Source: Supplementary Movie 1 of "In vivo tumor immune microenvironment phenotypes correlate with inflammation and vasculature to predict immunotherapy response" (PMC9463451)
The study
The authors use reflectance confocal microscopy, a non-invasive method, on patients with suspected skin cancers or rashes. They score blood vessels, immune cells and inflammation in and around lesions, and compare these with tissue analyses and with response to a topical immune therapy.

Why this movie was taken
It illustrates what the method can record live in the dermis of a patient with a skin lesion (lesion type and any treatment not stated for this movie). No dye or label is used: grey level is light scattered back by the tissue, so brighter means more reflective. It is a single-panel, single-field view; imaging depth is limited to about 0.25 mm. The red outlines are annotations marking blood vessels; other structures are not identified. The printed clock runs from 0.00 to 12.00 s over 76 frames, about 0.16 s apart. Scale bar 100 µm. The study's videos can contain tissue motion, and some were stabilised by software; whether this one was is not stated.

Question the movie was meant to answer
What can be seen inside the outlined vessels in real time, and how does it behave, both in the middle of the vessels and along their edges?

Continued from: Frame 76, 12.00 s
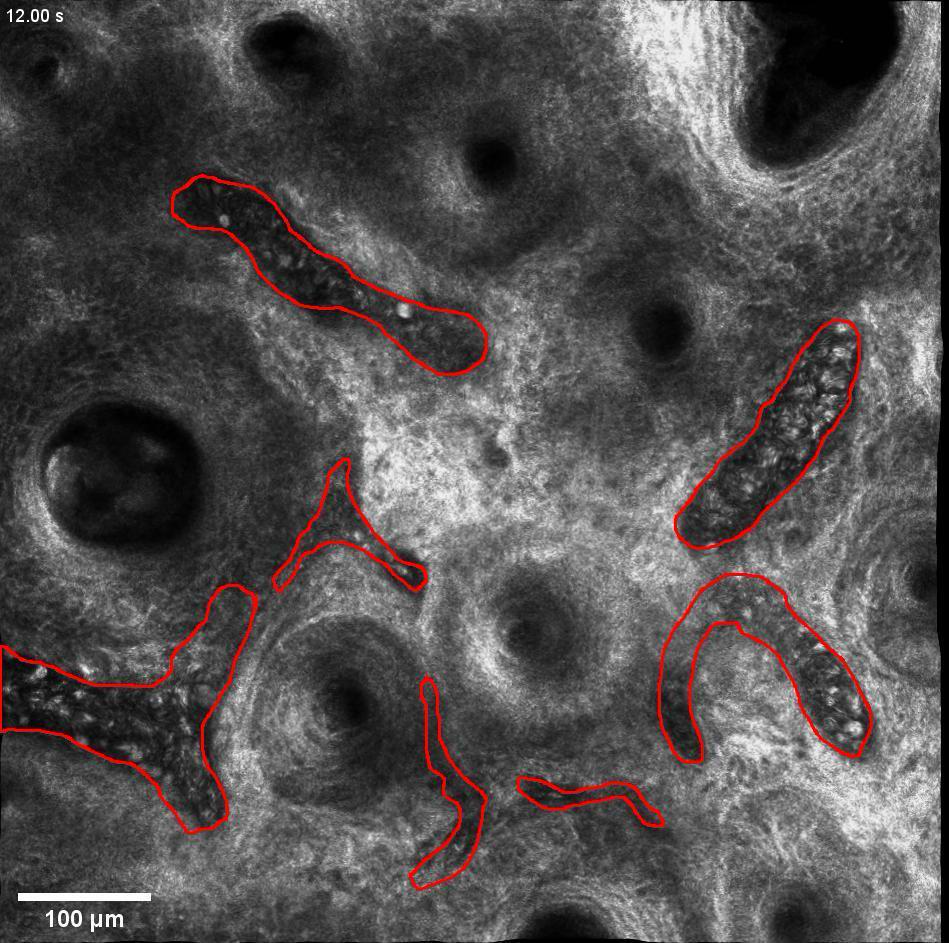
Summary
Dermal vessels carry blood cells through collagen-rich matrix, and some leukocyte-like cells brake against the walls. In inflamed venules, as known from other work, selectin bonds support rolling and integrins support arrest. Here, wider vessels held many reflective bodies at 0.00 s, and their mid-lumen cells were replaced between images throughout. In the upper-left vessel, one cell held near the blunt end for about 1.1 s, then rolled stepwise to beyond the narrowing, about 79 µm by 6.24 s, and let go at 6.4 s. A second cell held at the same spot from 8.80 to 9.92 s and followed the same route until 12.00 s. In the oblique vessel, one bright cell kept its place on the follicle-facing wall until about 7.0–7.2 s, while other cells rolled past it at about 3.4–3.5 and 6.7–6.9 s. It then moved about 25 µm by 7.68 s and joined several cells stopping and starting along that wall. In the branched vessel, a wall cell stayed from 5.6 to about 9.8 s. In the arched vessel, cells crept along toward the bend at roughly 10–20 µm/s. Adhesion was therefore brief and reversible wherever it could be followed to its end, and no cell visibly crossed a wall.

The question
The movie largely answers it. Cells flow through the middle of the wider vessels too fast to follow individually, while slower cells roll, pause or hold along the edges. The upper-left vessel shows rolling best, because single cells can be followed from image to image for 6.24 and 3.2 s. The oblique vessel shows holding best: the same wall position is occupied at 0.00, 3.04 and 6.24 s beside changing mid-lumen cells, and is vacated by 7.68 s. Rolling speeds lie between those reported in mouse mesenteric venules without stimulation, about 61 µm/s, and after endotoxin, about 7 µm/s (PMC3919751). The 7 s hold falls short of the 30 s used to define adherent leukocytes in human skin vessels (PMC3414823). Cell identity rests on size and brightness, rotation was not resolved, and locally slow flow could explain some drift. Lasting arrest and exit into tissue are not shown.

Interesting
First, a cell held for seven seconds, then released within about 0.5 s of another cell passing against it. Collision may have broken its bonds, but an earlier cell passed without effect. I am confident of the release and its timing, less so of the cause. Faster, longer recordings could count releases with and without passing cells; blocking selectins or integrins in an animal model could separate the bonds.

Second, two cells in the upper-left vessel paused at nearly the same point, within about 1 µm, eight seconds apart, then took the same path. A local patch of selectin-rich endothelium could do this, as could the vessel's entry into the section or a slow stream there. I am confident of the paths, unsure of the cause. Mapping pause sites over minutes at several depths would test it.

Third, reflective cells crowded wider vessels, while thin vessels showed few. Venules may selectively retain leukocytes, though larger lumens simply sample more blood. I am fairly sure of the pattern, unsure of selectivity. Counts per lumen area, followed by biopsy staining for CD45 and E-selectin, could test this.

